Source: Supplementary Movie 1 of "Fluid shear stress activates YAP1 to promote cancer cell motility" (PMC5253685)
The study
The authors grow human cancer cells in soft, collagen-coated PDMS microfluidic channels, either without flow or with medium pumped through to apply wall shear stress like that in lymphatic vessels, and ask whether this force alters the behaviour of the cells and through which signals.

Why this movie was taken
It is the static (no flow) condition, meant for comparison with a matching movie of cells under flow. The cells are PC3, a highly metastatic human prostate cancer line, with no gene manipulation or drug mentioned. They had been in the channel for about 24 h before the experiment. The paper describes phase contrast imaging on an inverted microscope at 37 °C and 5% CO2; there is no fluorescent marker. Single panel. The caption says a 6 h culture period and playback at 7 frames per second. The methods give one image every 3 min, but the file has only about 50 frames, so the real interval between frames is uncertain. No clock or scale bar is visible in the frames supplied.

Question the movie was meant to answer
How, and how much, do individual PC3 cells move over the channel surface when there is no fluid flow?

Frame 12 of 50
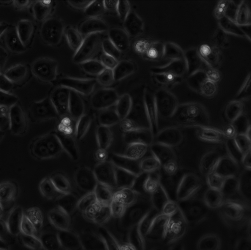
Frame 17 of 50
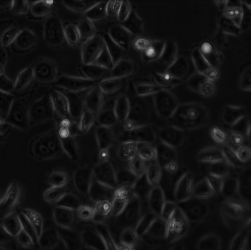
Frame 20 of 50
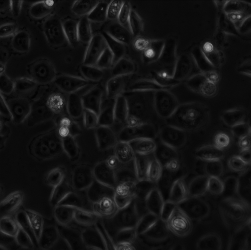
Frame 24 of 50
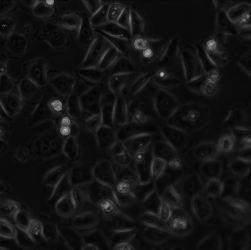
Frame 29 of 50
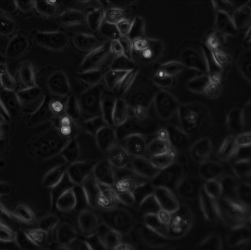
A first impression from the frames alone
One cell probably repeats stretch and recoil three times, at similar intervals. Seen: a long narrow cell (10-13) collapses to a teardrop by 15. A body at that site re-extends crosswise and is very long at 19-22. It loses its far end by 23 and becomes a slender diagonal spindle, lasting to about 33. It is a compact oval at 34. The notes describe these as separate cells or events, but position and shape are continuous enough for one cell. The releases would then fall near 13-14, 22-23 and 33-34, about 9 and 11 frames apart. Inference: slow elongation against fixed adhesions builds tension until one end fails, and the cycle restarts with a new axis. That relaxation-oscillator behaviour would explain active shape change with little travel. Stick-slip crawling is known in other cells. A regular period cannot be shown from three events.

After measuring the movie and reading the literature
One cell, two snap-backs, no steady rhythm
One prostate cancer cell was followed as it stretched thin, snapped back, spread in a new direction and later snapped back once more, but only two of the three claimed recoils were abrupt and nothing shows a repeating rhythm.

Only two of the three claimed recoils are abrupt, so the proposed rhythm has little left to stand on. Its cause was not testable: no adhesion, force or drug data accompany this movie, and a period cannot be established from three events.

The continuity of the cell largely holds up. Inspected in every frame from 8 to 36 and in most later ones, it lengthens between two broad neighbours from about 27 to 47 pixels by frame 13, while its halo-to-halo width falls from 13 to 8. One frame later its lower end has let go and it is 22 pixels long. Neighbours and stage do not jump. It re-extends at about 75 degrees to its old axis, reaching 40 pixels by frames 19-21.

The second claimed release is a gradual shortening from 40 to 32 pixels over two frames as one end changes place; the step 22-23 is within tracing error and is outscored by unclaimed steps. The third, 30 to 20 pixels at 33-34, is real but small, undone in one frame, and preceded by ten frames of nearly constant length. There is no fourth cycle. In favour of the reader, two build-ups do occur and the gaps, 9 and 11 frames, are similar; but gaps that alike arise in 10% of random triples. The cell also travelled a body length or more.

I then looked for the behaviour elsewhere. Among high-change events I judged six as clear elongated-to-compact releases, in five cells. A second abrupt release was seen in one of the five, the reported cell. Four of six events were flanked on both sides; one happened in open space and one had neighbours mainly on one side. Only two of six re-extended crosswise, and two ended in cells that stayed round. This went against my first reading, that squeezing and a right-angle turn explain the behaviour generally, and I have withdrawn it. Crowding may contribute in this cell, but there is no control count. One similar release was seen under flow.

The committed reading is ordinary, irregular end release followed by spreading. That adhesions fail under tension is inferred. The source paper's motility figures show tracks and speeds only. Abrupt, irregular tail retraction is described for fibroblasts (PMC10881163), and stick-slip length oscillation on lanes is reviewed (PMC11062138). What remains new is only its occurrence in these five PC3 cells, which is of little interest. A proper test needs outline and adhesion labels, faster frames, and flanked versus isolated cells counted blind.

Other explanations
1. Relaxation oscillator inside the cell (about 7%). For: two build-ups, gaps of 9 and 11 frames, axis reset after the first release. Against: the middle event is gradual, the third lacks a build-up, peaks decline, no fourth cycle, similar gaps in 10% of random triples; a second abrupt release in 1 of 5 cells.

2. More than one cell occupies the site (about 7%). For: about 7 min steps, crowding, sudden change at 14 and 34. Against: only one body fits each step.

3. Rounding for division or death (about 3%). For: bright compact body at f14; two of the six releasing events, (210,132) and (218,218), end in cells that stay round. Against, for this cell: re-spreads in 1-3 frames, no daughters or blebs.

4. Focus, stage or splice artefact (about 1%). Against: shifts at most 0.4 px, neighbours unchanged.

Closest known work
Nearest opened: PMC10881163 (passages) states that fibroblasts show irregular, abrupt retraction of a narrow tail, often seeming passive through release of adhesions. Same: the event and its irregularity. Differs: cell type, no crowding. Left as new: only that it is seen in 5 PC3 cells in this layer.

PMC11062138 (opened by passages): review of cells on narrow lanes, with rear and length oscillation and clutch-type stick-slip. Nearest to the oscillator idea; differs by imposed lanes and sustained oscillation.

PMC9395190 (opened by passages): fibroblasts in 3D matrix, contraction-extension periods of about 5-11 min, near or below the frame interval here.

PMC6941913 (Hennig 2020): not available; known only by title and citing text in a check.
PMC6863396: not opened; abstract only, membrane tension and rear retraction in 3D.

No paper was found on PC3 cells releasing from between neighbours; the search covers open titles and abstracts only.

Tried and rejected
My earlier reading that squeezing between neighbours followed by a right-angle turn is the general explanation: narrowed after counting, since only 4 of 6 events were flanked and 2 of 6 turned crosswise. (110,56), which I first listed as the same behaviour, did not re-extend crosswise within 8 frames.

Frame-difference score as a recoil counter: it found 13->14 but was dominated by bright drifting bodies and round cells, so it served only to pick examples; it gives no rate and no static-flow comparison. Of the twelve sequences in a check, six were left out as curved, ambiguous, out of plane, edge or bright-rounding cases: (60,44), (94,73), (88,208), (216,52), (208,38), (70,106).

Length is one hand tracing with an assumed 2 px error, not a second observer. Period analysis was not attempted. Searches on elastic release, crowding and multistability gave nothing closer.

